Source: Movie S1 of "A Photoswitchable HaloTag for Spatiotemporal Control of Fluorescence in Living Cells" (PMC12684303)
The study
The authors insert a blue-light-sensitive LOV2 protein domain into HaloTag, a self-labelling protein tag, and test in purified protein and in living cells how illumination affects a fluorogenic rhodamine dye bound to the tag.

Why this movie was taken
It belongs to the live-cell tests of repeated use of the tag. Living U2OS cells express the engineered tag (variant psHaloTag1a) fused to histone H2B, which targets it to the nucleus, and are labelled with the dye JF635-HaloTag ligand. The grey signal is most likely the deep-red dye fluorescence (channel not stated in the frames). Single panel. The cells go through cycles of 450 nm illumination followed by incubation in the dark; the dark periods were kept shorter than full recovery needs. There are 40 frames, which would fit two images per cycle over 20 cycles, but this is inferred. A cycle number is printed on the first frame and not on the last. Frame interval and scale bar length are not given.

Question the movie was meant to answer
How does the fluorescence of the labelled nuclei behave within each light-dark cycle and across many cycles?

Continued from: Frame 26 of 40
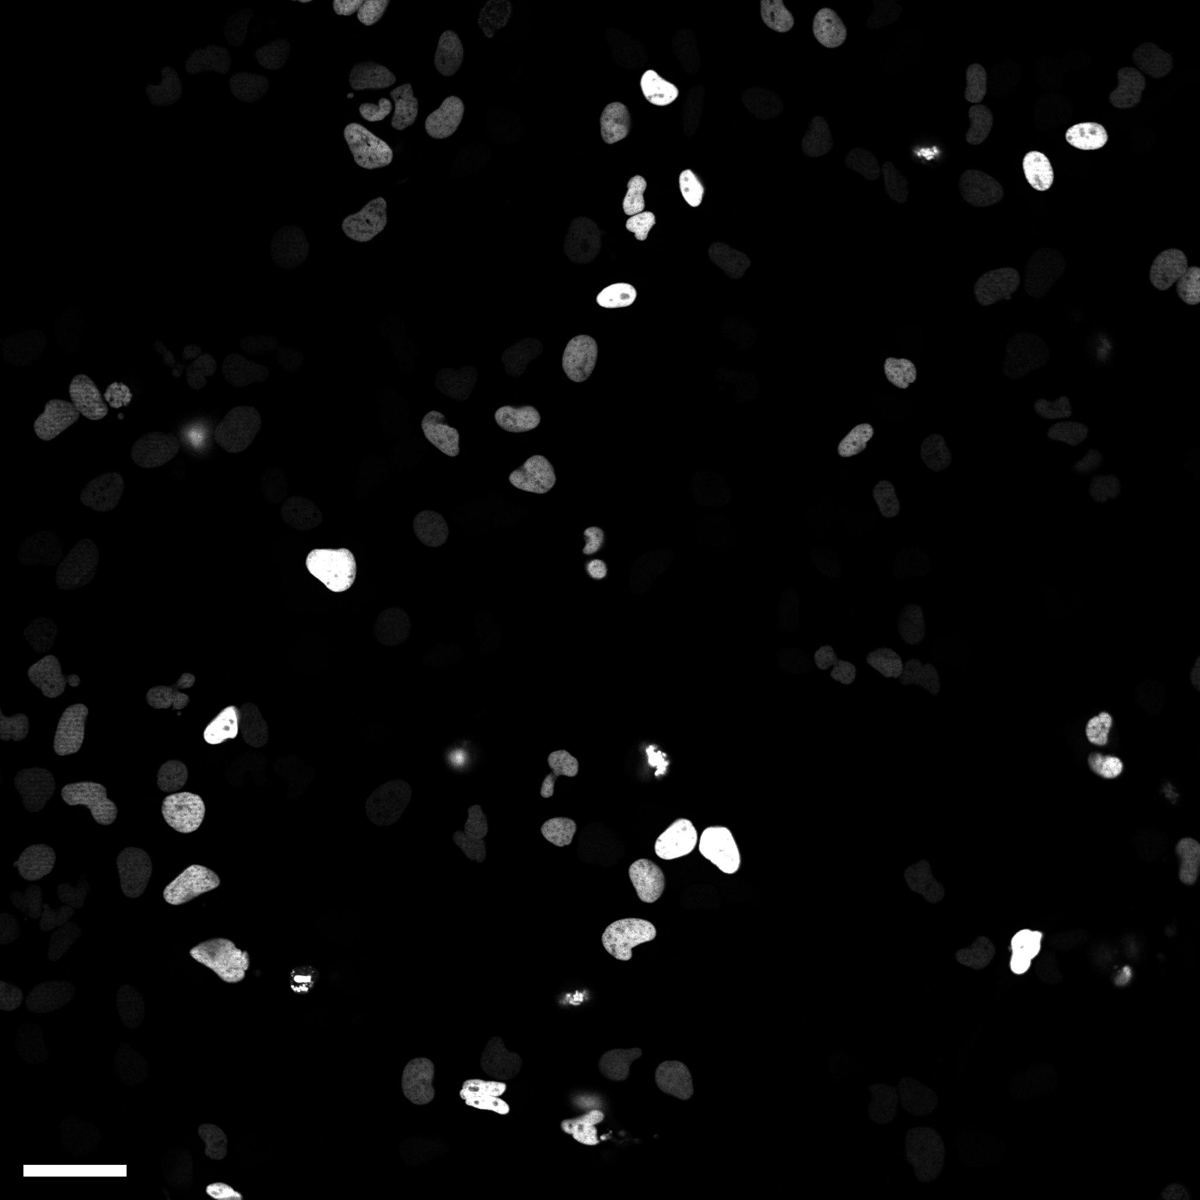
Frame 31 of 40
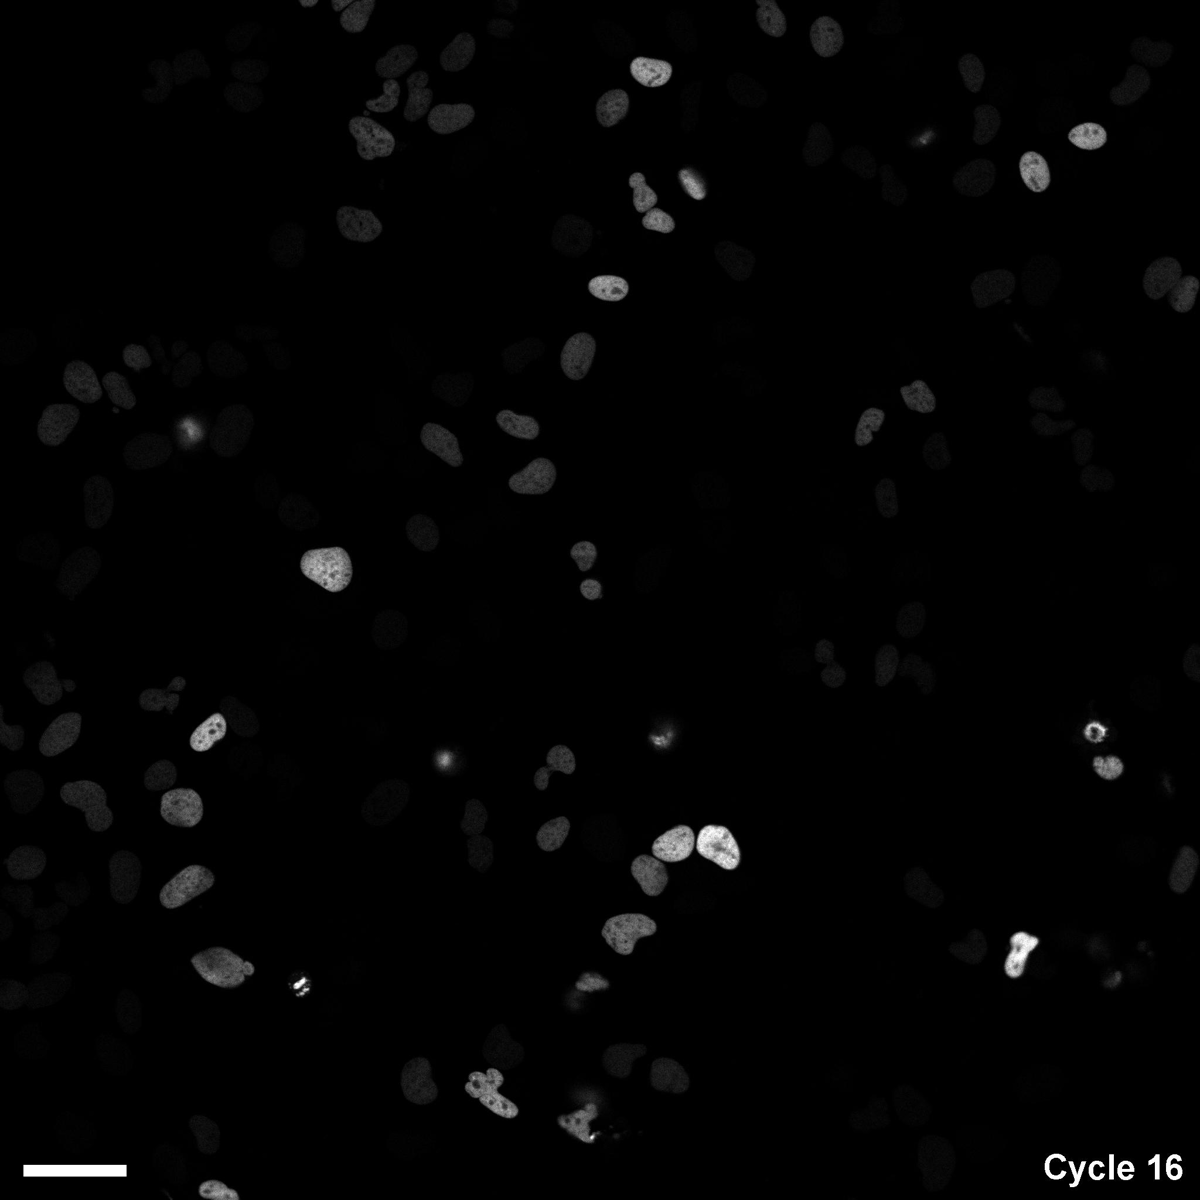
The tag completes full reversals in cycles 14 and 15 and is dim again at cycle 16. Steady nuclei still brighten about 2.1-fold. Peaks and troughs have slipped together by about 5 to 7% since cycle 1, while the summed signal per nucleus has not measurably changed. Incomplete dark reversion would raise troughs and shrink the contrast, and neither happens.

Cells keep dividing meanwhile. The condensed lower-centre nucleus separates into two blurred masses in cycle 14, and the sharper one regains a nuclear outline, confirming mitosis. The granular left body becomes a smooth nucleus, and a second one of similar brightness comes into focus beside it by cycle 16; this is probably its sister, which favours division over death. A dim upper-right nucleus turns granular in cycle 14 and forms a narrow plate by cycles 15 and 16. One of the paired nuclei at right condenses into a ring with a clear centre, as chromosomes do around a spindle seen end-on. The clumped chromatin near the bright pair has not separated, so its fate stays open.

The lower-left cell still holds its bar and flanking clumps: the bar tilts, probably because the spindle turns, but does not split, which fits prolonged mitotic arrest.

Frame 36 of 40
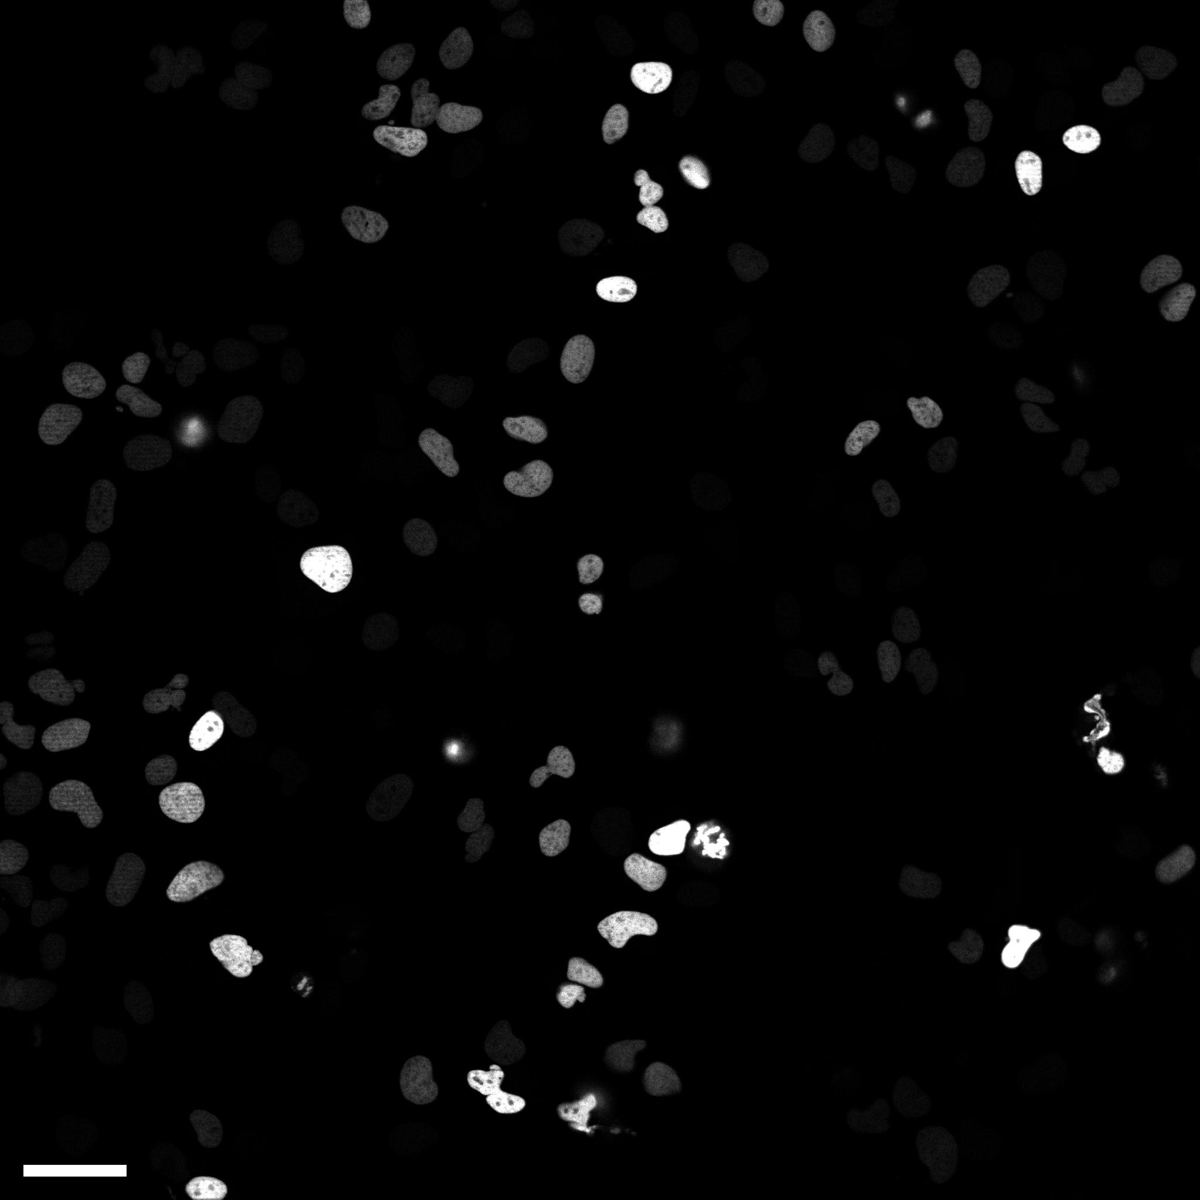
The tag completes two more full reversals and is back in its bright state in the lit phase of cycle 18. Steady, unsaturated nuclei still brighten about 2.1-fold. Peaks and troughs are both several per cent below their starting levels, falling in parallel, so the two states keep their contrast. The shortened dark periods therefore still cause no build-up of light-state tag. The summed signal per nucleus is nearly unchanged, so nuclear growth may explain much of the parallel fall, although slight dye loss cannot be excluded.

Division continues. Two upper-right plates, one bright and one dim, each separate into two sets at cycle 17. The dim cell has smooth daughter nuclei by cycle 18, about four cycles after turning granular. Both lower-centre daughters now have nuclear outlines. The right nucleus of the bright pair condenses into distinct clumps during the dark period before cycle 18, as in prophase or prometaphase. The ring of chromosomes near the right margin instead opens into a crooked strand without forming two sets, perhaps through disturbed alignment or cell death, and two blurred plates near that margin do not split.

The arrested lower-left cell is now dimmer in the light than it was in the dark at cycle 16. Its neighbours still switch fully, so movement out of focus or loss of chromatin is likelier than tag failure.

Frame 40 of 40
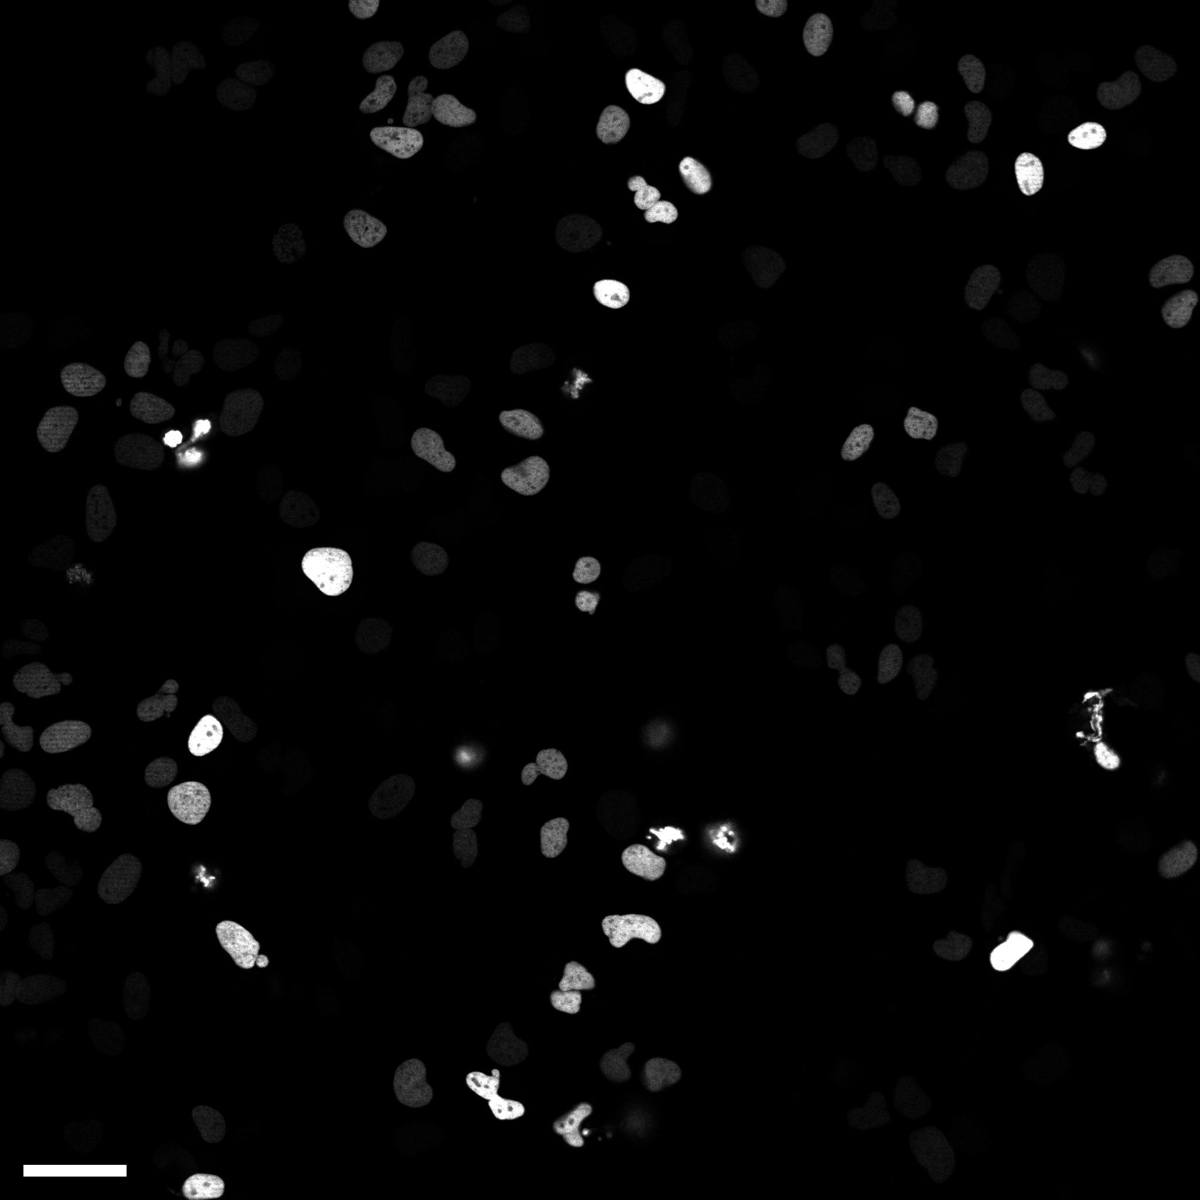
The tag completes two more reversals and ends the series bright, in cycle 20. Steady, unsaturated nuclei still brighten about 2.1-fold, the same factor as in cycle 1. Their mean brightness is now about 10% below the start in both the lit and the dark state, while the summed signal per nucleus is within about 3% of it. LOV2 therefore keeps shifting JF635 between its two forms without measurable fatigue or build-up of light-state tag, and any bleaching is small.

Cells continue to enter mitosis. A lower-left nucleus clumps through cycle 19, the left of the bright pair follows before cycle 20, and an upper-central nucleus and a dim left one condense within cycle 20. The upper-right masses regain nuclear outlines, confirming division. The blurred left mass resolves into three compact bodies, two of them joined by a strand, through multipolar division or apoptotic fragmentation.

Other cells do not progress. Two blurred plates near the right margin stay unsplit, and the crooked chromatin strands at right still have not formed two sets. The arrested lower-left cell fades from view while neighbours keep switching, which again points to chromatin loss or defocus rather than tag failure.

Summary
The U2OS cells carry psHaloTag1a in their chromatin through H2B, holding JF635 covalently. Blue light presumably flips LOV2 and loosens its helices, so the HaloTag surface favours the dye's open, fluorescent form; in the dark the fold returns. The nuclei fit this model. They start dim in cycle 1 (frame 1), brighten together about 2.1-fold within every cycle and are dim again at the start of the next (for example frames 11, 21, 31). The series ends bright in cycle 20 (frame 40). Interval and channel are not given, so times are in cycles, and which phase is lit is inferred. Nuclei move about half as far from dim to bright as from bright to dim, which places the long dark wait between cycles.

Switching continued in living, moving, dividing cells. One cell split in cycle 1. An upper nucleus condensed in cycles 2–3, separated by cycle 5 and re-formed lobed nuclei in cycle 9. A second upper cell re-formed lobed nuclei by cycle 11. A lower-centre cell divided around cycle 14, and two upper-right cells at cycle 17. Other cells stalled in apparent mitosis or possibly died. Condensed chromatin also switched, so the tag does not need interphase chromatin.

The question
Within each cycle, fluorescence rises about 2.1-fold and then falls. In 26 tracked, unsaturated nuclei the factor is 2.12 in cycles 1–3 and 2.09 in cycles 18–20. Mean peaks and troughs both slip by about 10%, mostly after cycle 6, while the summed signal per nucleus stays within a few per cent of the start. Troughs never rise, even from cycle 1 to 2. The tag therefore shows no measurable fatigue or build-up of its light state despite shortened dark periods, and little if any bleaching.

The movie answers clearly that switching is reversible and repeatable, and that its contrast is stable in unsaturated interphase nuclei. Saturation hides the brightest nuclei, and focus changes and nuclear spreading limit how finely dye loss can be judged. Two states per cycle give no kinetics, and without a tag lacking LOV2, the movie alone cannot prove the mechanism.

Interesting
1. Prolonged mitosis. The lower-left cell condensed before cycle 7, held a metaphase-like bar with flanking clumps from cycle 9 and faded after cycle 18. Two blurred plates near the right margin formed by cycle 16 from nuclei that condensed around cycles 12–13, and stayed unsplit to the end. The left cell stayed condensed from cycle 1 until it ended as three bodies. A dim upper-right cell, by contrast, went from granular to two sets in about three cycles. Unaligned chromosomes may have kept the spindle checkpoint active. Confidence is moderate for the first, low for the others. Test with tubulin and kinetochore markers, and an Mps1 inhibitor.

2. More condensed nuclei late. Frame 40 shows about nine condensed cells, against about two in frame 1. This could mean light- or dye-induced mitotic delay, a wave of divisions or chance; strong 488 nm light lengthens mitosis in RPE1 cells (PMC10620154). Confidence is low. Compare mitotic duration and death in unlit, undyed and untagged cells.

3. Lobed and fragmented nuclei. They are present in frame 1, and three divisions in the movie themselves yield lobed daughters, one with a probable micronucleus. They probably reflect segregation errors; lagging chromosomes are known to form micronuclei (PMC6505630). Confidence is moderate. Count them in parental cells, stain lamin and centromeres, and follow newborn daughters.

